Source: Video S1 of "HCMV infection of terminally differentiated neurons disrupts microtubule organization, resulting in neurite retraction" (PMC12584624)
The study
The authors grow forebrain neurons from human induced pluripotent stem cells, infect them with HCMV, and study cell shape, the cytoskeleton and virus output, with and without drugs that act on microtubules. The cultures also contain some astrocytes.

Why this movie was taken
It is part of the basic description of infected cultures. The virus is TB40/E-eGFP, which carries an eGFP gene driven by an SV40 promoter, so green reports virus-encoded eGFP in cells; grey is brightfield. Neuronal infections in the paper used 3 infectious units per cell, usually at day 51 of differentiation. No drug is mentioned for this movie. It is a single panel; the methods describe time-lapse in an IncuCyte S3 in-incubator system, 20x objective, one image every 2 h. The printed clock gives hours post-infection (hpi), from 2 to 146 hpi. Scale bar 100 µm. A red arrowhead added by the authors marks a place to follow. Cell line not stated.

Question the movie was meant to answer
What happens to the shape and arrangement of the cells and their processes after HCMV is added, and when and where does green signal appear?

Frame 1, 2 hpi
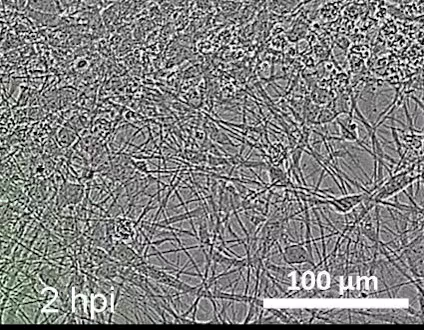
Human forebrain neurons derived from stem cells have built a mature network here: their cell bodies crowd together in clumps along one side of the field, and from there long axons and dendrites run out over more open substrate, crossing and joining into thicker bundles. Microtubules normally hold such processes straight and serve as tracks on which motors carry cargo between soma and tip; adhesion to the substrate and to each other balances the tension along them. Some astrocytes are probably mixed in, but brightfield alone does not identify them.

HCMV has just been added. In other cells, incoming capsids ride microtubules to the nucleus, and the virus later reorganises the cytoskeleton around a cytoplasmic assembly compartment. The experiment asks whether neurons keep their architecture through this takeover, with eGFP reporting expression from viral genomes that have reached the nucleus.

At 2 hpi the network looks intact: thin processes are mostly continuous and taut, spanning clear gaps, with only a few dark, compact bodies that may be dying cells or debris. No cell is distinctly eGFP-positive; the diffuse glow at one edge follows no cell outline and is more likely background than expression, which would be very early now. This is effectively the pre-effect baseline.

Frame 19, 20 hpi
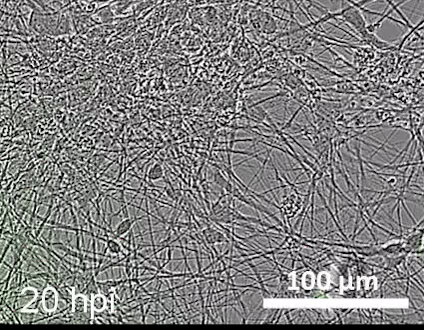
The infected neurons are still remodelling a living network rather than losing it: at 20 hpi, axons and dendrites remain long, continuous and mostly taut, with no widespread beading or retraction. Neighbouring processes separate and rejoin, redrawing the gaps between bundles, probably through zippering and changes in tension. One cell beside a compact, debris-like body leaves it by about 8 hpi and moves toward the soma clump, so at least some cells remain motile. Much of the apparent displacement is shared across the field, so the newly visible gap beside the clump need not mean that processes withdrew.

The first localised eGFP emerges by 18 hpi as a small spot among the lower processes, and by 20 hpi more faintly in a cell at the edge of the thick bundle. This suggests that viral genomes there have reached nuclei and are being expressed, while most cells show none. The diffuse edge glow stayed put as cells shifted and did not strengthen, supporting the background reading.

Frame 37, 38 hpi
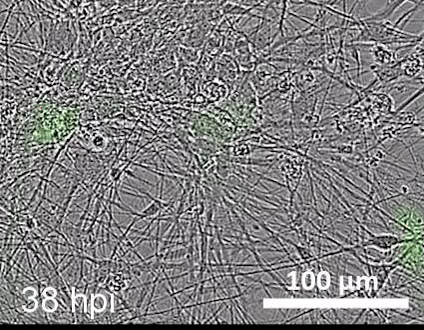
Viral gene expression is now unmistakable in a minority of cells. By 26 hpi, eGFP fills a cell at the margin of the soma clump, a dimmer one farther along that margin, and the cell at the thick bundle, extending the faint signal seen there. Genomes have probably reached these nuclei at different times or in different numbers, so expression starts unevenly. The diffuse edge glow fades almost completely by 36 hpi while cellular eGFP rises, as background would and reporter would not.

The brightest clump-margin signal widens by 32 hpi from a narrow strip to a broad patch, through cell spreading or a neighbour turning positive; the dimmer one also broadens. The bundle cell shows eGFP in short radiating processes, but neuron or astrocyte remains open. The earlier small spot brightens and elongates by 26 hpi and, if it is one cell, has travelled roughly 60 µm past fixed debris by 28 hpi; its last sliver leaves view soon after 30 hpi.

Long processes persist, now fanning from a focus beneath the dimmer eGFP region, perhaps because somata there are gathering and pulling. More rounded, granular bodies are visible, but they are mostly eGFP-negative, so infection is not shown to cause them.

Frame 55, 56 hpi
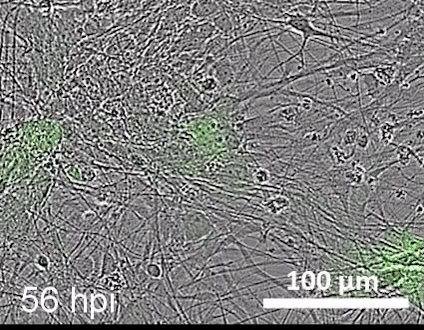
The network is reorganising around infected cells without losing its long processes. The fan beneath the central eGFP region gives way between about 44 and 56 hpi to a broad oblique tract of roughly parallel processes, running from the clump margin toward the bundle cell. Bundling under uneven tension, with traction from moving somata, probably explains this better than regrowth. A patch of debris stays fixed while neighbouring bodies shift, so part of the layer is truly moving.

The infected cells also change shape. The two central eGFP patches touch and stretch into an elongated form, but keep separate bright centres until 50 hpi; only by 52 do they give one compact signal, so two positive cells probably lay side by side before overlapping or joining. The clump-margin cell becomes a rounder body with dimmer signal below it. In the bundle cell, eGFP now extends in fine strands along the tract, so the reporter probably fills processes.

A small eGFP-positive cell or fragment appears near the clump by 50 hpi and persists, either newly expressing or moved in. A branched multipolar cell entering by 42 hpi remains eGFP-negative, so expression is still patchy.

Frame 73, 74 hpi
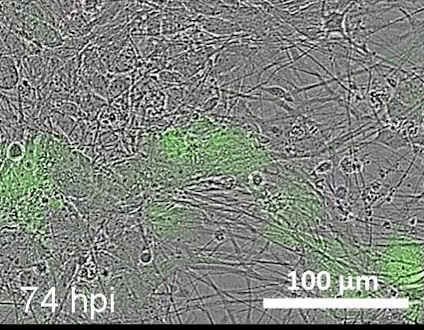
Infected cells are now spreading into broad territories as viral expression recruits more of the layer. The central eGFP region widens from about 30 to 80 µm by 68–74 hpi, forming a granular dome, and the clump-margin cells fill a larger patch. Spreading, close aggregation or membrane fusion could each explain this; fusion is plausible because the same virus strain turns iPSC-derived forebrain neurons into multinucleated syncytia carrying a neuronal tubulin marker (PMC10746155), but no membrane is resolved here.

New expression rises slowly: a patch beneath the central region, barely detectable at 56 hpi, is clear by 62–64, and a rounded one beside the tract emerges by 64–68. A long eGFP-filled process also crosses the otherwise eGFP-poor region. Progeny release typically begins around 72 hpi in fibroblasts, and late viral protein rises only near 100 hpi in comparable neurons (PMC10746155), so delayed expression from the inoculum is likelier than spread.

Between 62 and 70 hpi the tract tightens into an eGFP-filled cable reaching the bundle cell, then loosens by 74 as that cell's signal rounds up. Changing tension probably gathers the processes, while nearby gaps widen; many long processes still persist.

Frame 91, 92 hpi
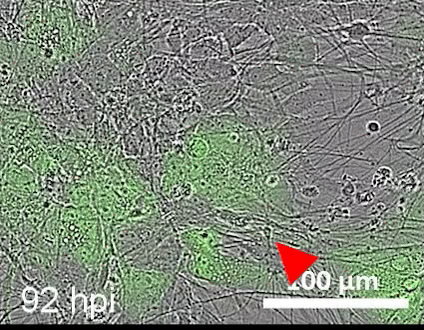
Infected cells spread into large continuous territories, but the first contact between the two biggest does not hold. By 80–82 hpi a dim eGFP-positive sheet joins the clump-margin cells to the central region with no visible border. It narrows by 86, and by 88–92 a seam of eGFP-poor neurites and granular cells lies between them again. Cells that spread against or over one another and then pulled apart explain this more simply than fusion across that line.

Within each territory, fusion stays plausible. The central region rounds up, then extends over the dimmer patch beside the tract, and by 92 hpi it is about 85 by 60 µm, with fairly even eGFP and no clear internal borders; overlapping, flattened cells remain possible. Inside it, a bright area condenses into a ring about 13 µm across, perhaps a vacuole or a rounded cell. Vesicle-like bodies cluster in the clump-margin sheet and, by 90–92, in the bundle-cell territory, suggesting vacuolation. eGFP also strengthens above the clump-margin sheet and appears below it, probably through late expression, though early spread is possible.

The oblique tract turns more horizontal after 82 hpi, squeezed between infected territories at the arrowhead. Long processes survive there and across the eGFP-poor region, so displacement still outweighs visible loss.

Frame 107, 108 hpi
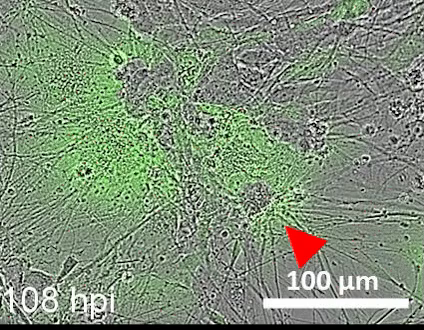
Infected territories are now becoming traction centres that reel the network in. Between 94 and 100 hpi the tract at the arrowhead collapses from a bundle running past the central eGFP region into a starburst of straight processes converging on its edge. There an eGFP-poor, granular mass appears by 96 hpi and compacts to about 20 µm by 102–108. Gathered somata, neurites or debris are likely; clustered nuclei or a viral assembly compartment are possible, but brightfield cannot tell. Straight, radial processes suggest pulling on anchored neurites rather than outgrowth.

The eGFP patch below the tract shrinks into this focus, while clump-margin territories merge into one bright domain with its own radial fringe by 104–108. This adds support for syncytium formation, though dense contraction of separate cells would look similar. Vacuole-like bodies with eGFP emerge in the upper clump by 100 hpi, and the reporter then links that area toward the central region. After 96 hpi, spread of progeny virus could contribute alongside fusion and late expression.

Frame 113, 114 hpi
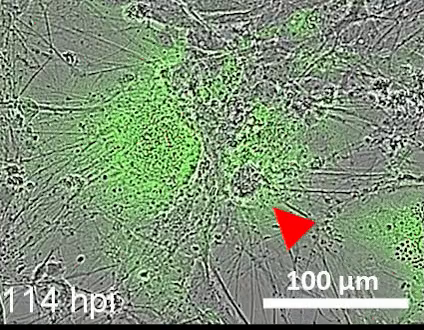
The infected territories are contracting and drawing together, taking the surrounding network with them. The clump-margin domain pulls its far side inward, mostly by 112 hpi, and becomes a compact, granular dome shifted about 30 µm toward the central region. Its retreat leaves a sparse area crossed by taut processes still anchored beyond it. Opposing movements rule out field drift alone, and actomyosin or motor-driven tension in the merged sheets is a likely cause. Between the two domains, an eGFP-poor band of cells and neurites is squeezed but persists, so they have not visibly fused.

The compact mass becomes a rounded, roughly 20 µm cluster ringed by eGFP, while the starburst beside it thins to fewer processes, through bundling, detachment or loss. eGFP normally enters nuclei, so its weak signal here makes clustered nuclei less likely than trapped eGFP-poor cells or debris.

The bundle-cell territory, which had slipped almost out of view at 106–108 hpi, moves back in by 110 with its cluster of vacuole-like bodies and sends a thin eGFP sheet toward the center. It approaches while the clump-margin dome comes from the other side, as expected if both belong to the same mechanical network.

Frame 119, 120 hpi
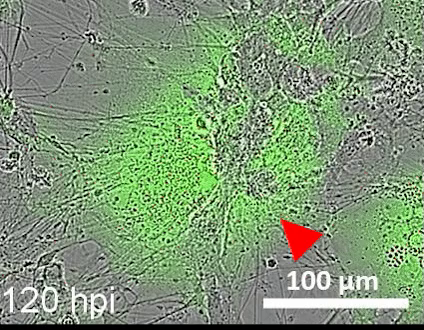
Infected cells are now spreading as well as pulling, and their territories are closing around the remaining eGFP-poor cells and neurites. By 118 hpi the central region is smoother-edged and brighter. A thin eGFP sheet extends from it around or beneath the compact cluster and roughly 15–25 µm over ground the starburst occupied. Adhesion-driven spreading of a shared cytoplasm could do this, though rising expression in cells already there is possible.

The cluster loses its bright rim but keeps its granular form and roughly 20 µm width, and stays about half as bright in eGFP as its surroundings. A discrete body that neither fills with eGFP nor disperses still fits trapped eGFP-poor cells or debris better than nuclei in a shared cytoplasm. Fewer straight processes now radiate from this region, through realignment, detachment or loss.

The clump-margin domain slides along the band toward the sheet, and a small, smooth, granule-free zone brightens at its leading edge by 118 hpi. Between the two domains the lower band narrows to taut strands but persists, so fusion between them remains unproven. The upper clump also gains eGFP, and the vacuolated bundle-cell territory spreads a broad eGFP sheet inward, through late expression, spread or movement.

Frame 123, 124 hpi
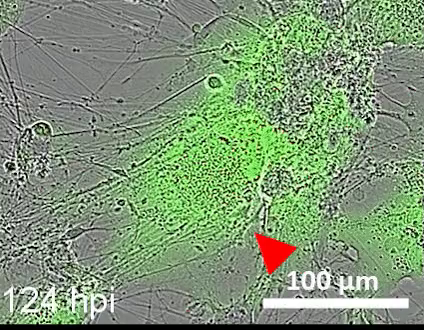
The two large infected territories close the gap between them and now form one nearly continuous eGFP-positive domain, this time by pulling together rather than only spreading into contact as they did near 82 hpi. At 122 hpi the eGFP-poor band still separates their upper parts. By 124 that part has gathered into the clump above, and the lower part is a short, refractile strand. The smooth, granule-free zone at the clump-margin domain's edge lengthens, and eGFP runs past the cluster into the central region. This strengthens the case for fusion, but apposed or overlapping cells could look the same without a membrane or content-mixing marker, and the earlier contact did not last.

Tension probably drove this abrupt step: the upper clump condenses, leaving a gap crossed by fine processes, and neurites on the other flank straighten toward the domain. Rounded bodies appear on some taut processes by 124 hpi, perhaps detaching cells or swellings.

The compact cluster persists beside the join, about 20 µm across and eGFP-poor. On the far side, the bundle-cell territory's sheet comes into near contact with the merged domain at 122–124 hpi, with dim eGFP spanning the join.

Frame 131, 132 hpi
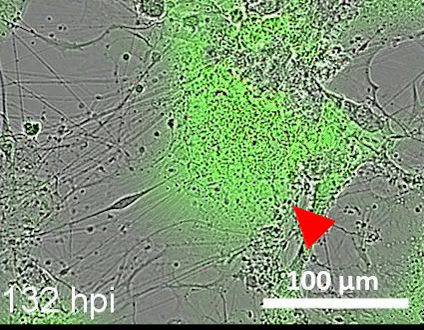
The merged infected domain is now contracting into a denser body, and the network around it is failing unevenly. Its eGFP-filled tail stays stretched along the neurites until 130 hpi, then largely withdraws by 132, probably because contractile tension overcame adhesion. The exposed substrate keeps straight, thin processes dotted with small dark bodies, perhaps swellings or fragments. A process on another flank has gone from taut to wavy, suggesting it lost its pull or an anchor. An eGFP-negative spindle-shaped cell shifts toward the domain, mostly after 128 hpi, by migrating or by being towed.

The last refractile strand dividing the domain is no longer distinct by 128 hpi, and eGFP runs continuously across that line, which fits fusion but does not prove it. The compact cluster stays recognisable until 130, then looks stretched at the domain's margin.

The bundle-cell territory does not join: its near contact with the domain holds to about 126 hpi, then breaks from 128 as its sheet withdraws, leaving debris and a gap spanned by fine processes. Competing tension from the two contracting territories probably parts them.

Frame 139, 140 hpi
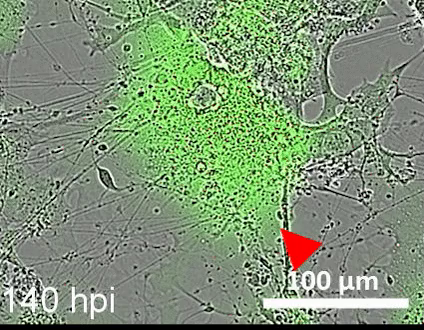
The infected domain is changing shape under tension rather than simply shrinking: it detaches on some flanks and spreads on another. Its edges beside the upper clump draw into smooth concave arcs by 136 hpi, as expected where a contractile sheet hangs between a few adhesions. By 138 its upper flank has spread about 35 µm outward over anchored neurites, while eGFP largely leaves the arm on the opposite side. A sharp border now separates the domain from the clump, so continuous infection has not erased every cell boundary.

The compact cluster, still rounded at 134–136, is drawn out into an irregular strand by 138. Neurites at the arrowhead gather into one taut cable by 140, probably bundled by the domain's pull. A different eGFP-poor, bright-rimmed body, about 20 µm across, appears within the domain by 138; a rounded cell or vacuole is likely.

The eGFP-negative spindle cell loses its long processes and shortens, probably after losing its anchorage to the domain.

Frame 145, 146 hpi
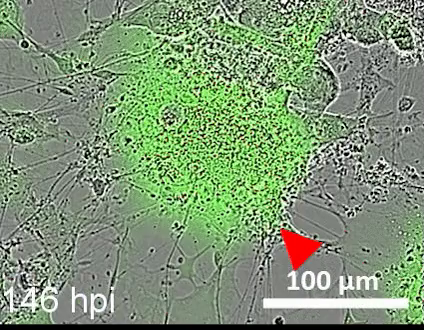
The infected domain ends the movie by drawing itself into a compact, roughly 140 µm body, and the network around it keeps failing. It first spreads along the lower flank: by 144 hpi eGFP runs past the arrowhead, following the neurite cable. By 146 that extension has pulled back, and the cable has given way to a granular mass with fine processes fanning from it, probably as adhesion lost to tension.

On the far flank, the straight parallel neurites thin out among beaded, granular clusters, consistent with detachment or degeneration, though processes do survive. The sharp border with the upper clump blurs as granular cells crowd against or over the domain, and a smooth eGFP-poor lobe bulges where the concave arcs hung. A smooth vesicle beside the bright-rimmed body appears at 142 and is gone by 146, as a transient vacuole would be.

The spindle cell re-extended processes at 142 before rounding, so its earlier shortening was not final. Syncytium formation remains likely but unproven without a membrane or nuclear marker.

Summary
HCMV reprograms cells in a neuronal network whose long processes are kept taut by adhesion, microtubules and tension. At 2 hpi the network is intact with no distinct eGFP-positive cell. Expression starts unevenly: a small spot by 18 hpi, clear positive cells by 26, and more through 74, probably from delayed expression of the inoculum. The eGFP-positive share of the field grows from about 2% at 38 hpi to 14% at 74, 33% at 92 and 60% at 118–120, then stops rising. Later gains could include spread, since late viral protein rises near 100 hpi in comparable neurons (PMC10746155).

From about 68 hpi the positive regions widen and join into granular territories, losing internal borders. The two largest touch through a dim sheet at 80–82 hpi, but an eGFP-poor seam parts them again by 88–92. They then act mechanically: between 94 and 100 hpi neurites converge into a starburst at the arrowhead, and by 112 the clump-margin domain retracts toward the central one. At 122–128 the two become continuous, while the vacuolated bundle-cell territory nearly joins at 122–126 and then withdraws. The merged domain alternately spreads and contracts, ending at 146 hpi as a body about 140 µm wide. Glycoprotein-driven fusion, which this strain causes in such neurons (PMC10746155), followed by cytoskeletal contraction explains this best, though tight aggregation remains possible. Surrounding processes thin, bead or lose tension, mostly after 124 hpi, but some survive.

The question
The movie answers partly. It clearly shows separate infected cells giving way to a few large eGFP-rich territories, and a fine neurite mesh becoming radial bundles, then sparse, partly beaded processes around a compact mass (2, 56, 108, 124 and 146 hpi). Localised eGFP appears by 18 hpi among the lower processes and is unmistakable by 26 at the soma-clump margin and the thick bundle, then broadens and merges (74–128 hpi). The movie does not prove fusion, because membranes and nuclei are unmarked. Neurons and astrocytes cannot be told apart. Without a mock-infected culture, some clumping, cell death and neurite loss may not be caused by the virus; in comparable cultures dying cells were as common in mock as in infected wells at 7 and 14 days (PMC10746155).

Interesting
First, infected territories seem to pull on their surroundings: neurites straighten toward them, and edges form concave arcs at 136 hpi. Merged cells may pool contractility, or lose adhesion. I am fairly confident of tension, unsure of its source. Traction-force microscopy, laser cutting of neurites, and myosin II or microtubule inhibitors would test this.

Second, eGFP-poor cells or clusters persist beside and within bright domains, such as the 20 µm cluster seen from 96 to 136 hpi. It stays about half as bright as its surroundings and, if it is one object, ends at the domain's margin as an irregular strand by 138, so trapped uninfected or dead cells seem likelier than clustered nuclei. Confidence is low. Nuclear and lineage markers, immediate-early antigen staining, and mixing of two differently labelled cell populations would separate these, and the last would also test fusion, including why the contact at 82 hpi failed and the one at 124 held.

Third, vacuole-like bodies gather in several infected territories from about 88–92 hpi, and a smooth lobe and a short-lived vesicle (142–144 hpi) appear late. They could reflect endosomal swelling, osmotic stress or dying cells; confidence is moderate that they exist, low on cause. Endolysosomal and viability dyes, with a mock control, would help.

